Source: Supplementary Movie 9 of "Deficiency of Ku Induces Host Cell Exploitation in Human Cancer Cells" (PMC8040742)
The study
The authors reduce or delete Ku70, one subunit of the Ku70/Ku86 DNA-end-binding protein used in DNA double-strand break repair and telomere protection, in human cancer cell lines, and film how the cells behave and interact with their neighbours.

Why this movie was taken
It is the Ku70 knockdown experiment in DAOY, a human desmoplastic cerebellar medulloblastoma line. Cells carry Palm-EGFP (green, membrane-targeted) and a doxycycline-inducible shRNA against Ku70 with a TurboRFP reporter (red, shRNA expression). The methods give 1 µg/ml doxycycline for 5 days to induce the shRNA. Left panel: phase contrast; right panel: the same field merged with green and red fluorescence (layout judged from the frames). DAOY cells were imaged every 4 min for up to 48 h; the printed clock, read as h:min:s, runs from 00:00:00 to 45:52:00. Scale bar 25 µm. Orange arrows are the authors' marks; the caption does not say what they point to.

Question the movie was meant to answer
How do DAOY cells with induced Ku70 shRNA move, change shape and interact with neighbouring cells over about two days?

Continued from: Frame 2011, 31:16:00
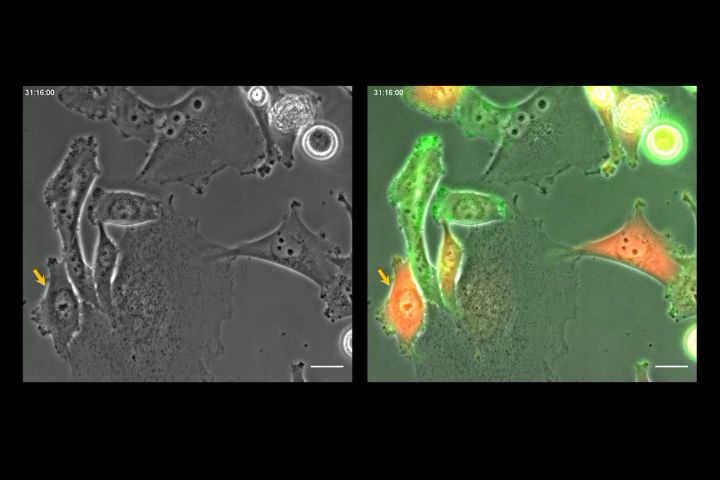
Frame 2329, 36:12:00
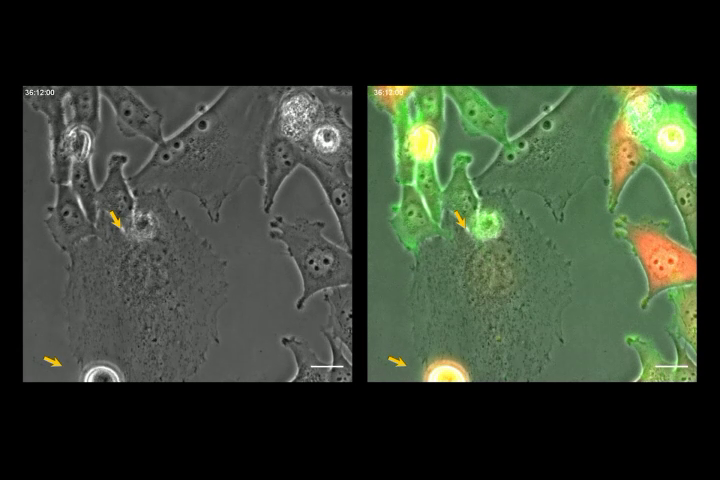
The weakly EGFP-positive cell divides on the giant's upper margin, so its earlier shortening was probably retraction before mitosis as well as recoil. It is a smooth sphere from 32:08 and two daughters by 33:44. One spreads from 34:32; her arrowed sister stays round beside the giant nucleus over two hours later, overlapping the boundary between them. Slow re-adhesion, as in earlier sister pairs, is likeliest, though early cell-in-cell entry is not excluded.

The EGFP-positive column resolves by 34:32 into four cells, two above and two below, each with its own nucleus. This fits the daughters of the two earlier divisions, so the common outline was overlap. The double-labelled spindle slides between them, then collapses within about 15 min, from 35:36, into a knobby mass and is a sphere over them by 36:12; lost adhesion or early death would fit.

The arrowed TurboRFP-positive cell crawls away, stretching its contact with them until it breaks between 34:32 and 35:20, leaving a thin strand. What is probably the same cell is a sphere by 36:12, through mitosis or lost adhesion. The giant spreads where it had been.

The sphere beside the uncleared remnant gives way between 31:40 and 32:08 to a smaller round body on a spread EGFP-positive area, suggesting another division; the round body is still there at 36:12.

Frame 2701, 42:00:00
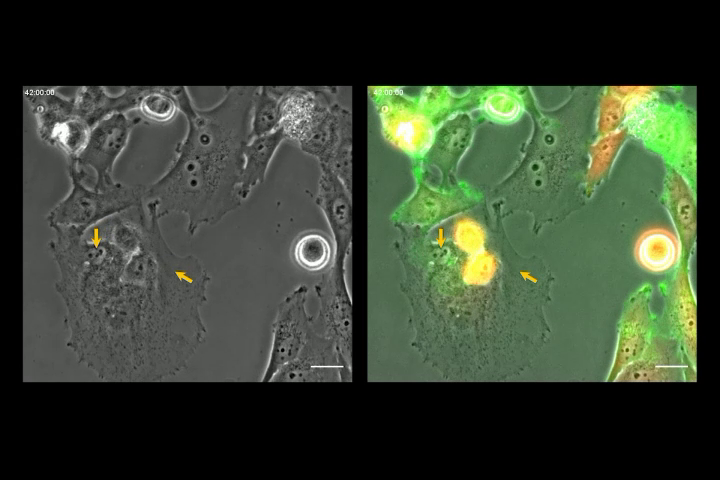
The weakly EGFP-positive round daughter makes the closest approach to cell-in-cell entry, then reverses it. She leaves her sister and sits within the giant's outline against its nuclear region by 38:04. Her bright phase halo fades between about 37:00 and 38:45 although she stays round, as expected if the giant's thin cytoplasm covered her or she lay beneath it. The halo returns as a crescent from 39:00 and a full ring by 41:24. She flattens between 41:48 and 41:56, showing an intact nucleus with nucleoli inside a diffuse Palm-EGFP patch, so she was not digested.

The double-labelled cell is probably dying. It never re-spreads, sheds a small vesicle by 37:24, and its phase-bright body shrinks from about 20 µm to 14 µm across by 40:00. It rides on or inside EGFP-positive neighbours, two of which round beside it from 40:36 to divide. Apoptosis and death after entry both fit.

The TurboRFP-positive sphere was mitotic: it is paired by 36:40. The compact daughters travel together roughly 100 µm through the giant's territory to its nucleus; entry, or crawling over or under it, remain possible. Their TurboRFP stays confined, arguing against fusion.

Another TurboRFP-positive cell is round by 37:36 and stays spherical over 4 h later, suggesting delayed mitosis or lost adhesion. One beside the uncleared remnant rounds at 40:00 and divides by 40:36. The round EGFP-positive body there loses its ring by 41:04; its fate is hidden.

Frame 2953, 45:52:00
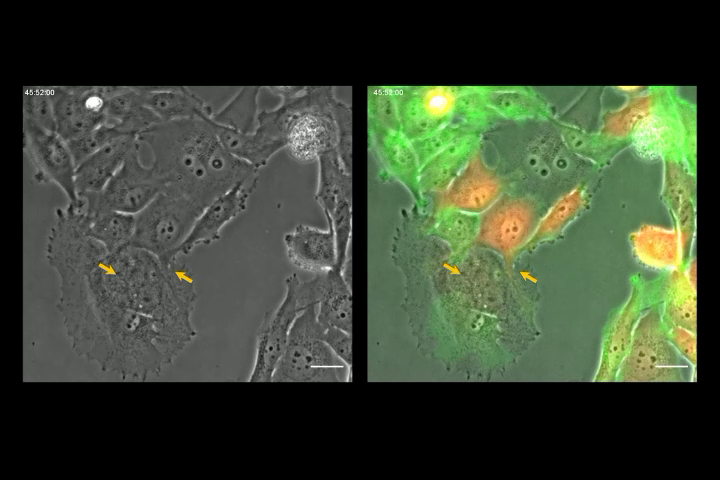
Both apparent entries into the giant cell end outside it, while the double-labelled cell ends as a corpse. The weakly EGFP-positive daughter's nucleus lies beneath a sharp edge at 42:36, slides against and partly behind the compact TurboRFP-positive pair from 43:00, and re-emerges by 44:24. She then travels around the giant nucleus behind a diffuse Palm-EGFP fan that reaches the giant's lower lamella by 45:52, so she is probably crawling over or under her neighbours.

The TurboRFP-positive daughters, compact against the giant nucleus until about 44:00, spread one after the other by 45:16 into two nucleated cells with a distinct border. Their eight-hour delay in adhesion also ended outside the giant.

The other TurboRFP-positive sphere stays round for about seven hours, then blebs strongly from 44:52, narrows into unequal lobes by 45:08 and flattens as one body by 45:52. Prolonged mitosis ending in failed cytokinesis, a possible route to polyploidy, would fit; recovery from lost adhesion is less likely but possible. By contrast, the triangular EGFP-positive cell divides normally: it rounds by 43:20 with a plate-like band inside and is two daughters by 44:08.

The double-labelled body shrinks to about 10 µm by 43:12 and stays phase-bright among its EGFP-positive neighbours, confirming death; whether it lies on or inside them is unclear. The lysed remnant also persists, so clearance was never shown.

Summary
DAOY cells move by pushing out actin-driven lamellae, gripping the substrate and their neighbours, and pulling in or tearing loose their rears. Here they cycle repeatedly between spreading and rounding. A very large, thin, weakly labelled cell stays attached for all 46 h without visibly dividing, while smaller cells crawl across its territory. The double-labelled cell stays with it for much of the first 21 h, nesting against its nucleus (08:24), then pulls itself away (21:36). It later rounds up over EGFP-positive neighbours (35:48) and dies, shrinking from about 20 µm to 10 µm (37:08–43:12). Contacts stretch and recoil, as when the former passenger parts from its host (10:08).

TurboRFP-positive cells still divide (11:28–12:24, 19:56, 36:40), as do EGFP-positive cells (08:12, 23:52, 44:08), and the field fills by 45:52. Daughters often re-adhere late: one after about 4 h (24:28), two pairs or members after about 8 h (41:56, 45:16). One cluster dies by lysis (04:48–04:56), losing TurboRFP but keeping Palm-EGFP; its remnant persists to the end. The apparent entries into the giant cell ended with separate, spread cells.

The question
The movie answers this partly. Cells expressing the shRNA reporter remain motile, change shape strongly, divide and make prolonged, reversible contacts, including close nesting and overlap (08:24–09:40, 17:04, 25:20). The strongest candidate for entry into the giant cell loses its phase halo at 37:00–38:45, regains it, and flattens with an intact nucleus by 41:56. Brief entry and exit fit, but so does passage beneath the giant; phase contrast cannot separate inside from above or below. Stable engulfment, fusion and digestion are not shown. The double-labelled corpse may lie on or inside its neighbours.

The movie cannot say which behaviours Ku70 loss causes: it has no uninduced or scrambled-shRNA control, TurboRFP does not measure Ku70, and the giant cell's knockdown status is uncertain. The study's EGFP-only DAOY movies (6 and 7) also show knobby margins and prolonged close contacts; in movie 7 a round cell circles a flat giant cell's nucleus for about 24 h. These behaviours therefore do not require the shRNA.

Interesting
First, rounding is unusually prolonged. One TurboRFP-positive sphere lasts about seven hours (37:36–44:48), blebs, narrows into two unequal lobes (45:08) and flattens as apparently one cell. This looks like prolonged mitosis with failed cytokinesis, which could create polyploid cells, though lost adhesion remains possible. Confidence in the delay is high, in its cause moderate. H2B imaging with an integrin-activation assay, with and without doxycycline and with shRNA-resistant Ku70, would separate them.

Second, the giant cell never visibly divides, yet smaller cells repeatedly crowd round its nucleus. It could be a senescent or polyploid cell whose surface or secretions hold neighbours, or simply a large obstacle. Confidence that it is polyploid is moderate, that it attracts cells low. DNA content, p21, γH2AX and migration tracking beside giant and ordinary cells would test this.

Third, dead cells stay uncleared. The lysed remnant persists for about 41 h, and the double-labelled corpse stays bright among its neighbours while they divide. Neighbours may lack efficient phagocytosis, the remnant may be too large, or the corpse may already be enclosed. Confidence in persistence is high. Annexin V and pH-sensitive labelling, with confocal stacks and control cells, would test this.

